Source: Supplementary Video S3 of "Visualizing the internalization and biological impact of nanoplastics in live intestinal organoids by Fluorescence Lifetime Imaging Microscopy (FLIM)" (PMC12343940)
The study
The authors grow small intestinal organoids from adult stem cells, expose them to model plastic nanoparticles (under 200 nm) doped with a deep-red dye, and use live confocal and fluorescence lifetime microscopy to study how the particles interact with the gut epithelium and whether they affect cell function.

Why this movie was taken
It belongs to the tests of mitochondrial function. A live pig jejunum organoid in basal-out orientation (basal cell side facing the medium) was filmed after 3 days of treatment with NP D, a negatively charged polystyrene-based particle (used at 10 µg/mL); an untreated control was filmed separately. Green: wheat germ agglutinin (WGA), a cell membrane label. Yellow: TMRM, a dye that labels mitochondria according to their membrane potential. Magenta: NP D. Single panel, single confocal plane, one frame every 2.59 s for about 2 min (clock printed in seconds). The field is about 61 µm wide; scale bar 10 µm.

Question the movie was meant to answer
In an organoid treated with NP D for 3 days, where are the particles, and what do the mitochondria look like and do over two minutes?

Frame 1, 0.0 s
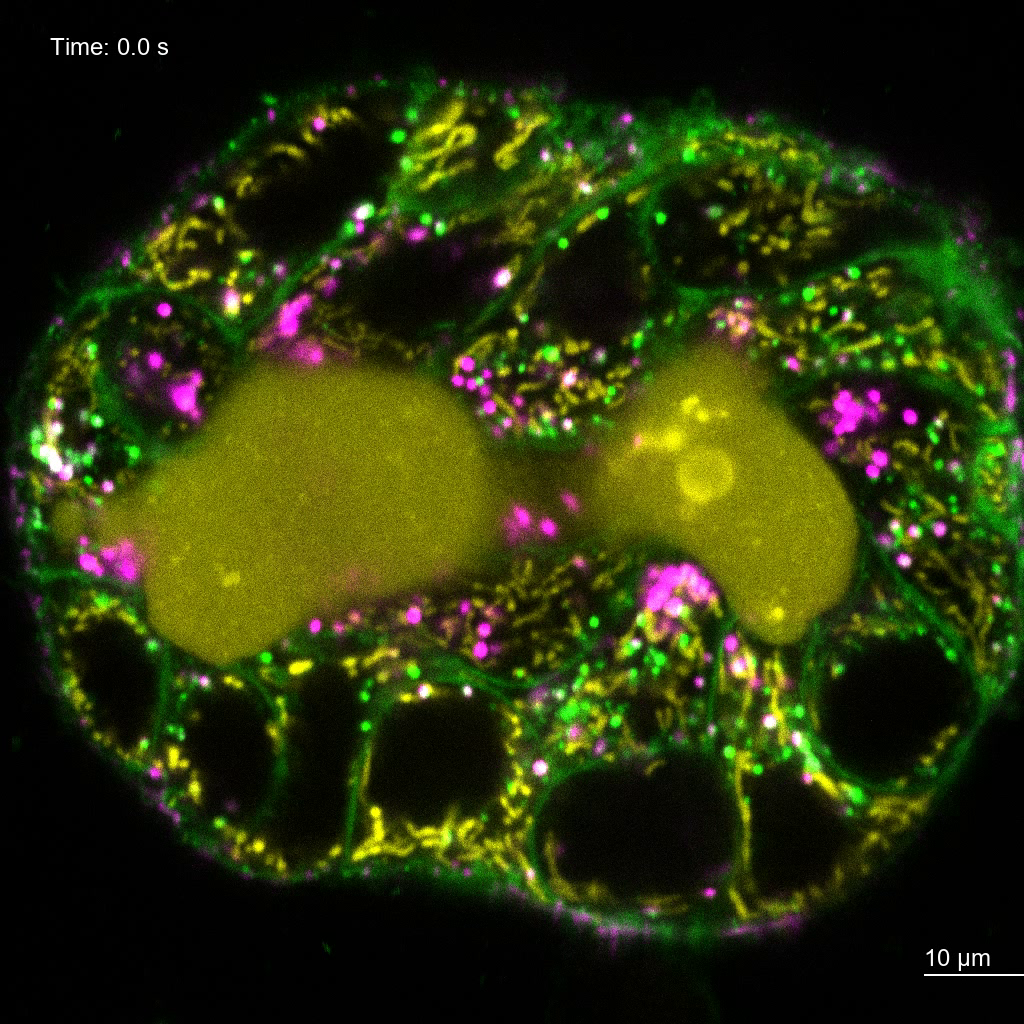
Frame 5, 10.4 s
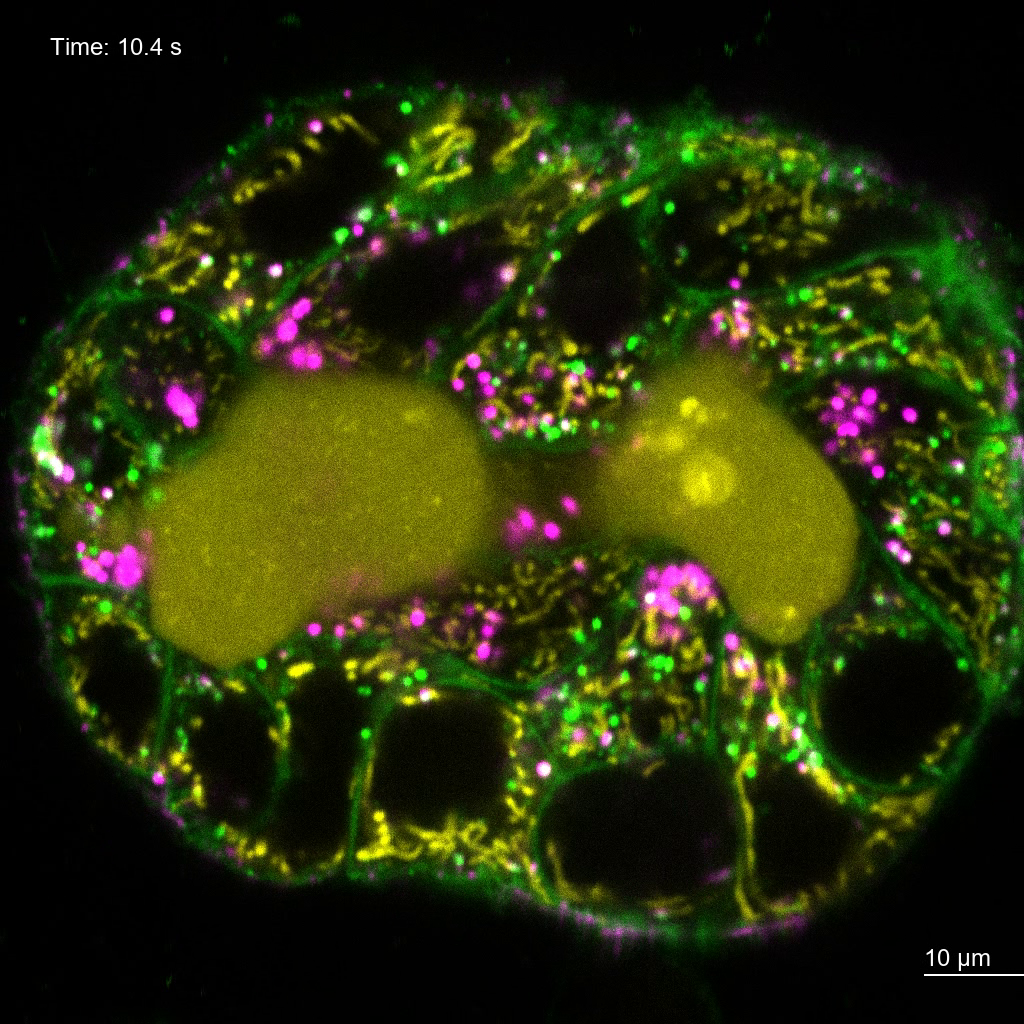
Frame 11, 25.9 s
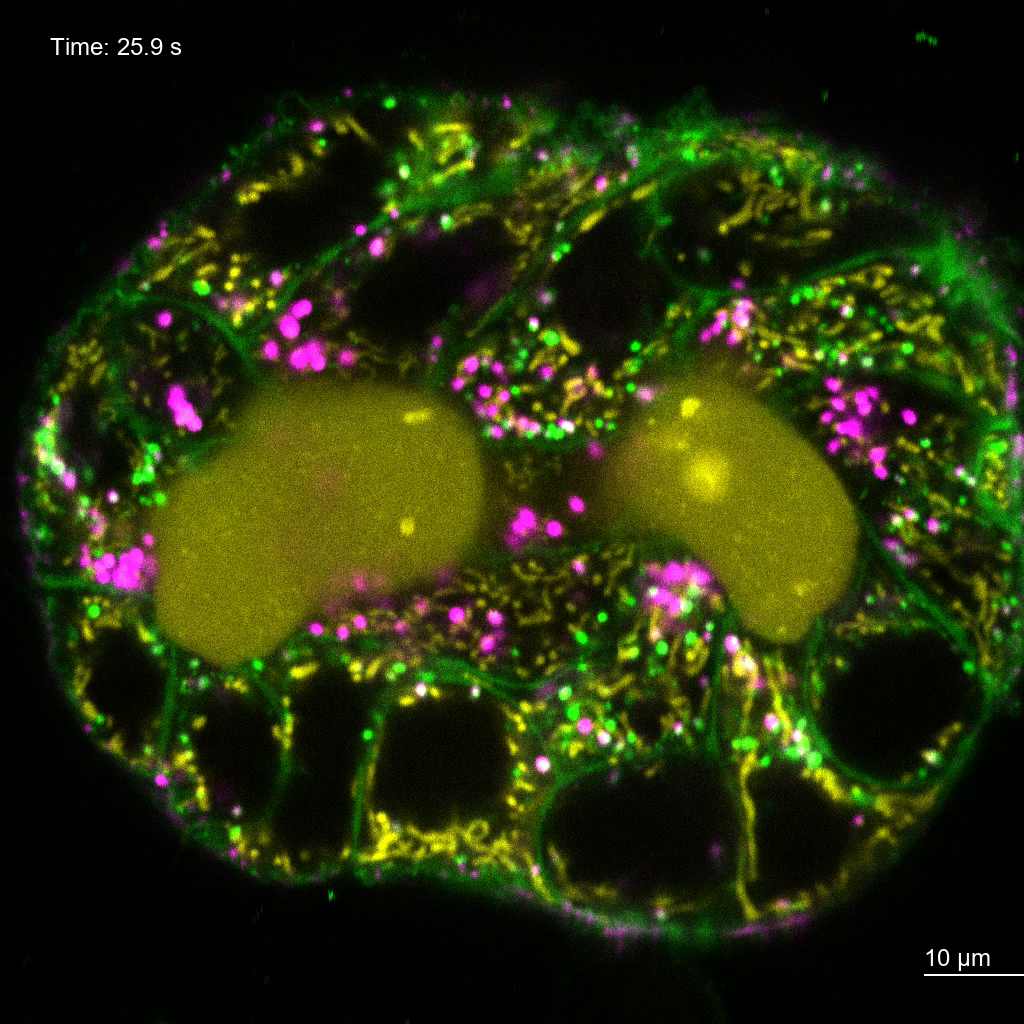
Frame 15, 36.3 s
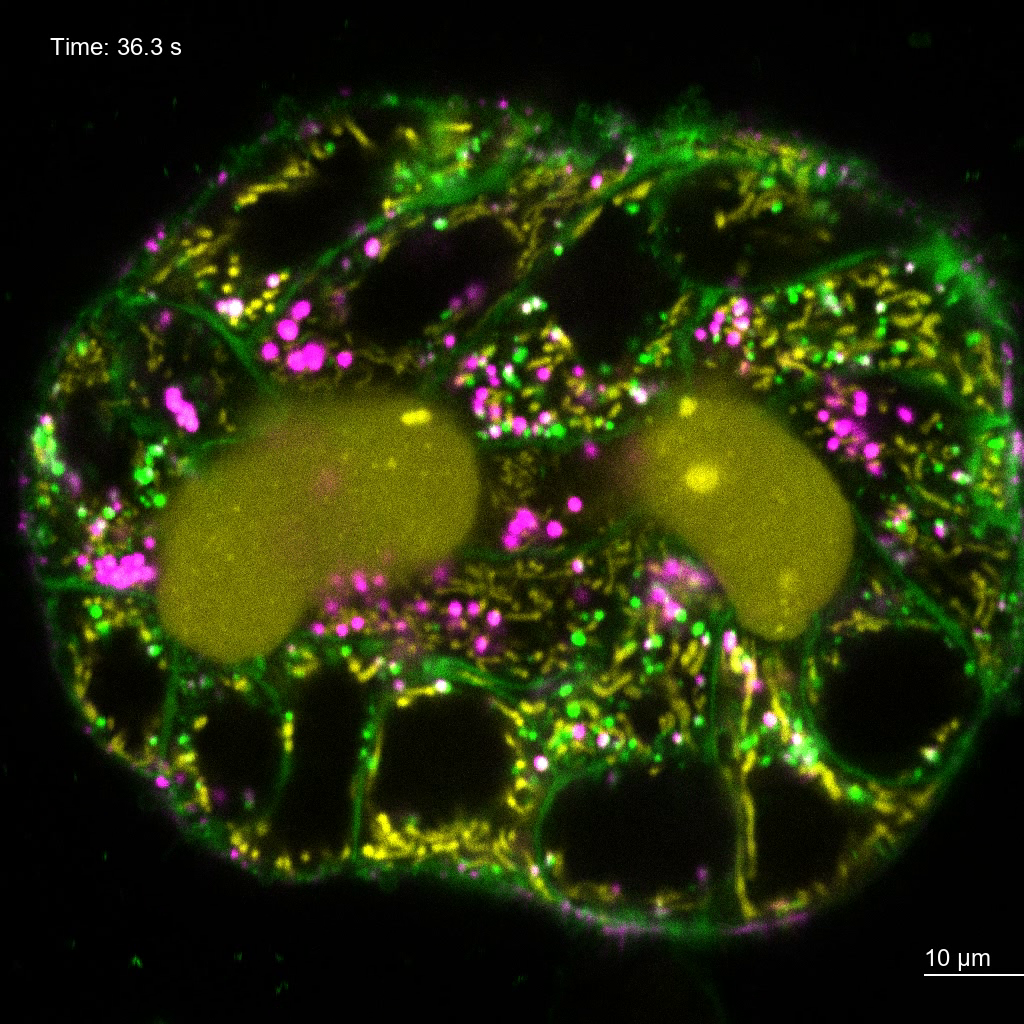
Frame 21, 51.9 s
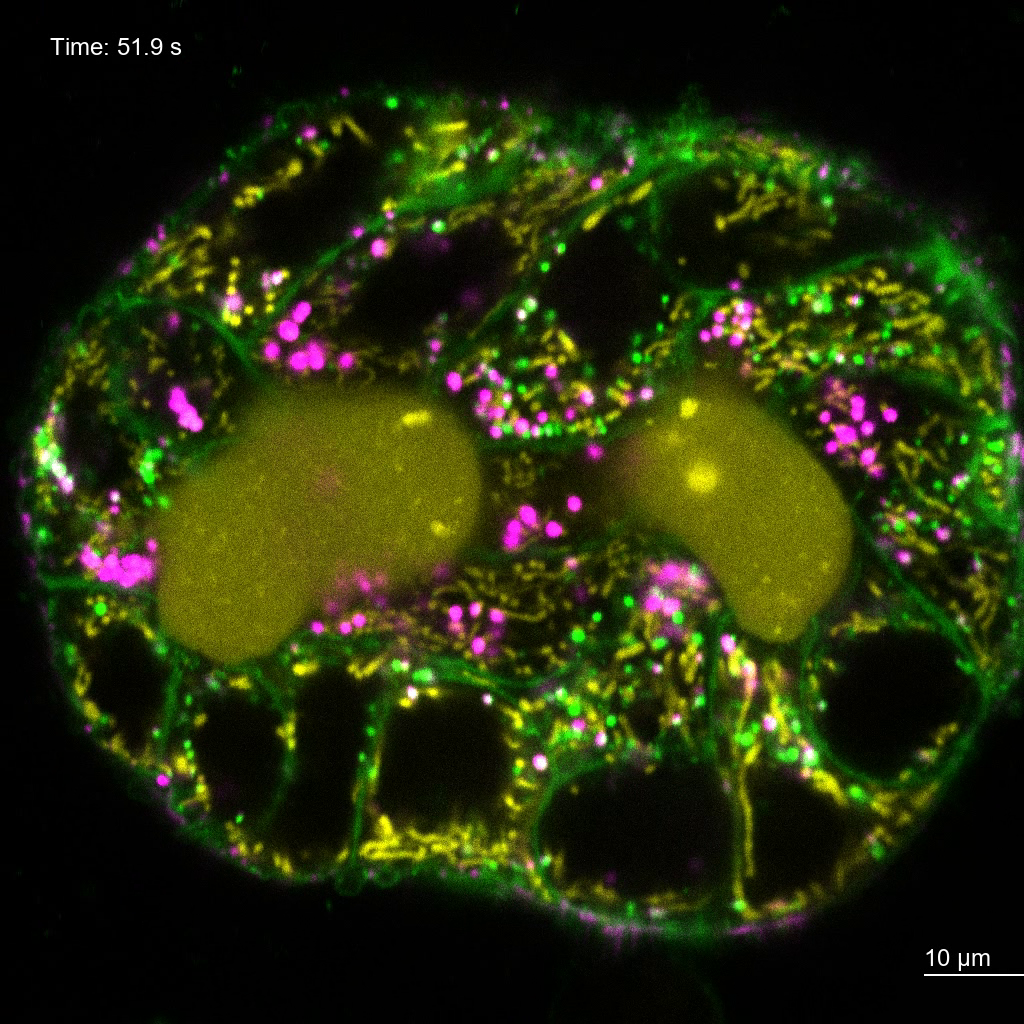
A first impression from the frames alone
Lumen TMRM is strong, uniform and similar in both pockets, and declines while mitochondrial TMRM persists. Seen: both pockets carry diffuse TMRM far above the medium outside, and the notes put its fall at about 30% in two minutes without a matching loss in mitochondria. Known: TMRM is a lipophilic cation and can be a substrate of multidrug efflux transporters. Inference: apical efflux could load a sealed lumen, making it a readout of transporter activity and barrier. Binding to mucus or debris is the main alternative for the filling; bleaching or leakage could cause the fall. The untreated control lumen also holds TMRM (summary), so this is not an NP D effect, but it complicates any whole-organoid TMRM measurement.

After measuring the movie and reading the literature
Mitochondrial dye channel fills organoid lumen and fades
In one nanoplastic-treated pig gut organoid, the signal in the mitochondrial-dye channel also fills both visible pockets of the inner cavity and fades there by about 31% in two minutes while mitochondria stay bright; an untreated organoid's cavity was filled too but did not fade in the same steady way, and the cause was not tested.

No efflux-inhibitor, unstained, FCCP or light-dose test can be run on these files, so the cause of both filling and fading is untested. What follows is first what is seen.

In a basal-out gut organoid the apical side faces a closed lumen, so exported molecules are trapped. In the treated pig organoid, both visible pockets carry a smooth signal in the TMRM channel, about twelve times brighter than nuclei and not WGA or particle colour. The pockets stay at a ratio of 0.90-0.93. Black medium pixels prevent a lumen-to-medium ratio. The untreated organoid also has a filled lumen: 2 of 2, so NP D is not required. The source paper's example organoids show no obvious filled lumen, so this is not claimed for organoids in general.

The selective fade is a 1 of 2 result. In the treated organoid both plateaus lose 31-32%, while thresholded mitochondria go from 98.0 to 100.7 and shells of cytoplasm end at 1.04-1.10, with dips in between. In the control the lumen drops about a fifth, then partly recovers, and its mitochondria lose about 4%, or 7-12% by regional mean. There the contrast is weak and focus may explain it.

Why is the dye there? TMRM stayed in the bath at 10 nM, and a freely equilibrating cation should not exceed polarised cytoplasm. Pumping has precedent: Rho123 collects in the lumen of basal-out human jejunal enteroids unless elacridar is present, Hoechst is exported into mouse organoid lumens, and P-gp removes TMRE from T cells. Binding and autofluorescence remain open.

Why does it fade? Bleaching of a finite pool is the leading guess, but three measurements fit poorly: one debris object holds its excess, though near saturation; the fractional rate accelerates; and the control recovers after an equally fast start despite less light per area. Against drainage, cell gain is neither monotonic nor graded from the lumen, and the smaller pocket is no faster. Focus is not the sole cause, since the section regrows during the fall.

The source passages read do not discuss lumen TMRM. Figures 6, S5 and S15 were viewed; for S14 only the legend was read. Whether lumen pixels entered the paper's lifetime averages is unknown. The observation stands; it looks like a possible TMRM case of known luminal rhodamine efflux.

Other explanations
1. Binding to mucus or dead-cell content without transport (about 25%, filling). For: bright debris; bright internal blobs in apical-out TMRM images, Fig S5I. Against: fine lumen texture decorrelates at once (lag-1 r = 0.13; mitochondrial region 0.84), so no rigid gel, but noise lowers r and soluble binders remain.

2. Autofluorescence (about 20%, filling). Not excluded: no unstained TMRM-channel control; S2 is another channel. It would also fit a bleachable lumen.

3. Leak or reabsorption (about 20%, fall). For: debris steady, cells up 4-10%, accelerating loss. Against: whole-cell sum not monotonic (14.6M, 13.9M, 15.4M), no gain graded from the lumen, smaller pocket no faster.

4. Focus or shape drift (about 20%, fall). For: area shrinks early and a slanted edge falls most; S4 lumen brightness roughly follows its area. Against: S3 fall continues while area regrows; profiles stay flat.

5. Dilution by secretion (about 5%, fall). Against: cross-section does not expand to match.

6. Global laser or display change (under 3%). Against: mitochondria, green and blue totals steady within about 10%. A black-level offset could still exaggerate the fractional fall.

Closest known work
NEAREST, PMC13657221 (opened at passages): Rho123 accumulates in the lumen of basal-out human jejunal enteroids; elacridar keeps it in cells. Same: gut segment, topology, rhodamine cation, lumen. Differs: human, 10 uM, inhibitor control, not TMRM. Left as new: an apparent TMRM case in pig organoids (2 of 2), and a two-minute fall in 1 of 2; neither mechanism is shown.

PMC8241135 (opened): BCRP moves Hoechst 33342 into mouse organoid lumens; cites Rh123 P-gp organoid assays (Zhang 2016, Zhao 2017; not opened).

PMC12213397 (opened): P-gp blockade raises TMRE in iNKT cells; suggests TMRM may be extruded. No lumen.

PMC5867146 (opened, no TMRM passage): MitoTracker Red is a P-gp substrate (title/abstract).

Not opened: PMC5004175 (pig P-gp); PMC7555276 (porcine jejunum transporters).

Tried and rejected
Saturation hiding a mitochondrial fall in S3: rejected, at most about 0.3% saturated.
WGA or NP D bleed-through: rejected by colour and by the NP-free control.
Focus drift as sole cause in S3: disfavoured by area regrowth; a part is not excluded.
Dye return to nearby mitochondria: no graded gain.
Dose scaling: pixel area gives S3 about 1.53 times S4's light per area, but S4's lumen is not monotonic (first-half k 3.0e-3 to 3.5e-3 per s, as fast as S3, then rising), so untestable; the equal early rate does not support simple dose scaling.
Decay form: exponential, offset and linear residuals 13.0, 9.5, 13.9 (left) do not choose.
S4 measurements against a general lumen-only fall: cells 0.97; thresholded mitochondria 109.5 to 104.9; four regional means down about 7-12%; a diffusely stained cell or lumen part 0.86, a debris cell 1.02.
S2, S6 as lumen controls: not usable.

